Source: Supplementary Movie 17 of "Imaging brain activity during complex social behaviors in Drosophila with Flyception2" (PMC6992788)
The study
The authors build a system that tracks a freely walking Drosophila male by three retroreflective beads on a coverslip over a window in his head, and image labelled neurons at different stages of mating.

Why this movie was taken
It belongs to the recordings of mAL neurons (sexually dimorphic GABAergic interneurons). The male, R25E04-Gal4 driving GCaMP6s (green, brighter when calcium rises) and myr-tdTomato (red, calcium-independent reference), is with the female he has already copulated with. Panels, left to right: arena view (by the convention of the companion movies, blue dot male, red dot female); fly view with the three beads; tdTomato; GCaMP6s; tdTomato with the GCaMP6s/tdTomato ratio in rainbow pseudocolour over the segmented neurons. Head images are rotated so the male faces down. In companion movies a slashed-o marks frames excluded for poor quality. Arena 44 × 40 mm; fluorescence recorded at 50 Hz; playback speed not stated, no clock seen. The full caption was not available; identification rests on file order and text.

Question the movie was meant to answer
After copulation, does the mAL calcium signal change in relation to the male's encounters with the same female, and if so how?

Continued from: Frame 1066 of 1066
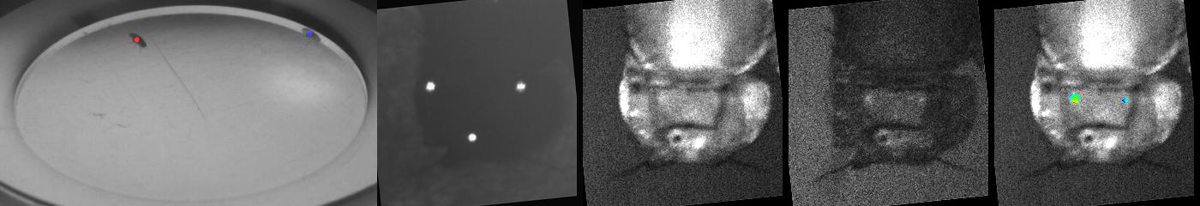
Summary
MAL neurons are male-biased GABAergic cells. In earlier work, foreleg taste of another fly's pheromones excites them, and they inhibit P1, which promotes courtship (PMC4695383). GCaMP6s/tdTomato reports their calcium, but not P1 activity. No clock is shown, so times are frame numbers.

In frames 1–67 the already-mated male crossed the arena beyond foreleg reach of the female, and the mAL ratio stayed low. He then walked up to her at the wall. At frames 93–97, with his body within about a quarter of a body length of hers, she left abruptly, apparently by jumping, and landed on the floor with both wings spread. He halted, then moved on along the wall without following. mAL was low just before and just after. In frames 112–157 he turned on the spot through a reversal of course, with mAL near baseline. A second pass at about two body lengths (closest near 175) brought no paired response. He then walked far away and rested from about frame 331. During this rest GCaMP6s climbed in one mAL cluster from about frame 470, levelled off around 640–755, and partly subsided by the end, without visible courtship.

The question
The movie answers this only partly. I saw no clear mAL change locked to the female. The one close encounter (93–97) is the key test. Contact is not resolved, and the frame in which she is off the wall is excluded, but the sampled frames on either side of it and most that follow are readable. GCaMP6s in both regions stays as bright, relative to the brain beside it, as during the approach. A strong response is unlikely; a weak or very brief one remains possible. The second pass shows no paired response without contact. The largest elevation, about a third in ratio, builds while the pair are nearly half the arena apart and both mostly still, so mAL calcium is not simply tied to meeting her. One male, one close encounter and no pre-copulation comparison cannot establish a post-mating effect.

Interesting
1. One mAL cluster ramped up slowly while the male rested far from the female (470–755), then partly subsided. The rise is in GCaMP6s, with tdTomato and the neighbouring brain nearly level, and the opposite cluster shows no comparable climb. Confidence that calcium rose is fairly high, though a focal shift could contribute; its cause is unknown. It could be tonic inhibition linked to satiety or quiescence, and the two sides may be controlled separately. Image resting mated and unmated males with calcium-insensitive GFP controls, tracking each side.

2. The female escaped at the male's arrival, and he did not follow although she soon stood still within two body lengths (93–112). Approach and pursuit may be separately gated after mating, or her escape may end his interest. The behaviour is fairly certain; its cause is not, and wall-seeking could explain the approach. Compare many encounters before and after copulation, with mAL silenced and P1 imaged.

3. The female's repeated pivots at long range (355–467, about 765–780 and 936–956) drew no visible orientation from him and no distinct mAL rise. mAL was already falling before the second and recovering before the third. Distant motion may not engage the circuit in this state. Confidence is moderate. Present a moving fly-sized target at set distances, with and without pheromone.

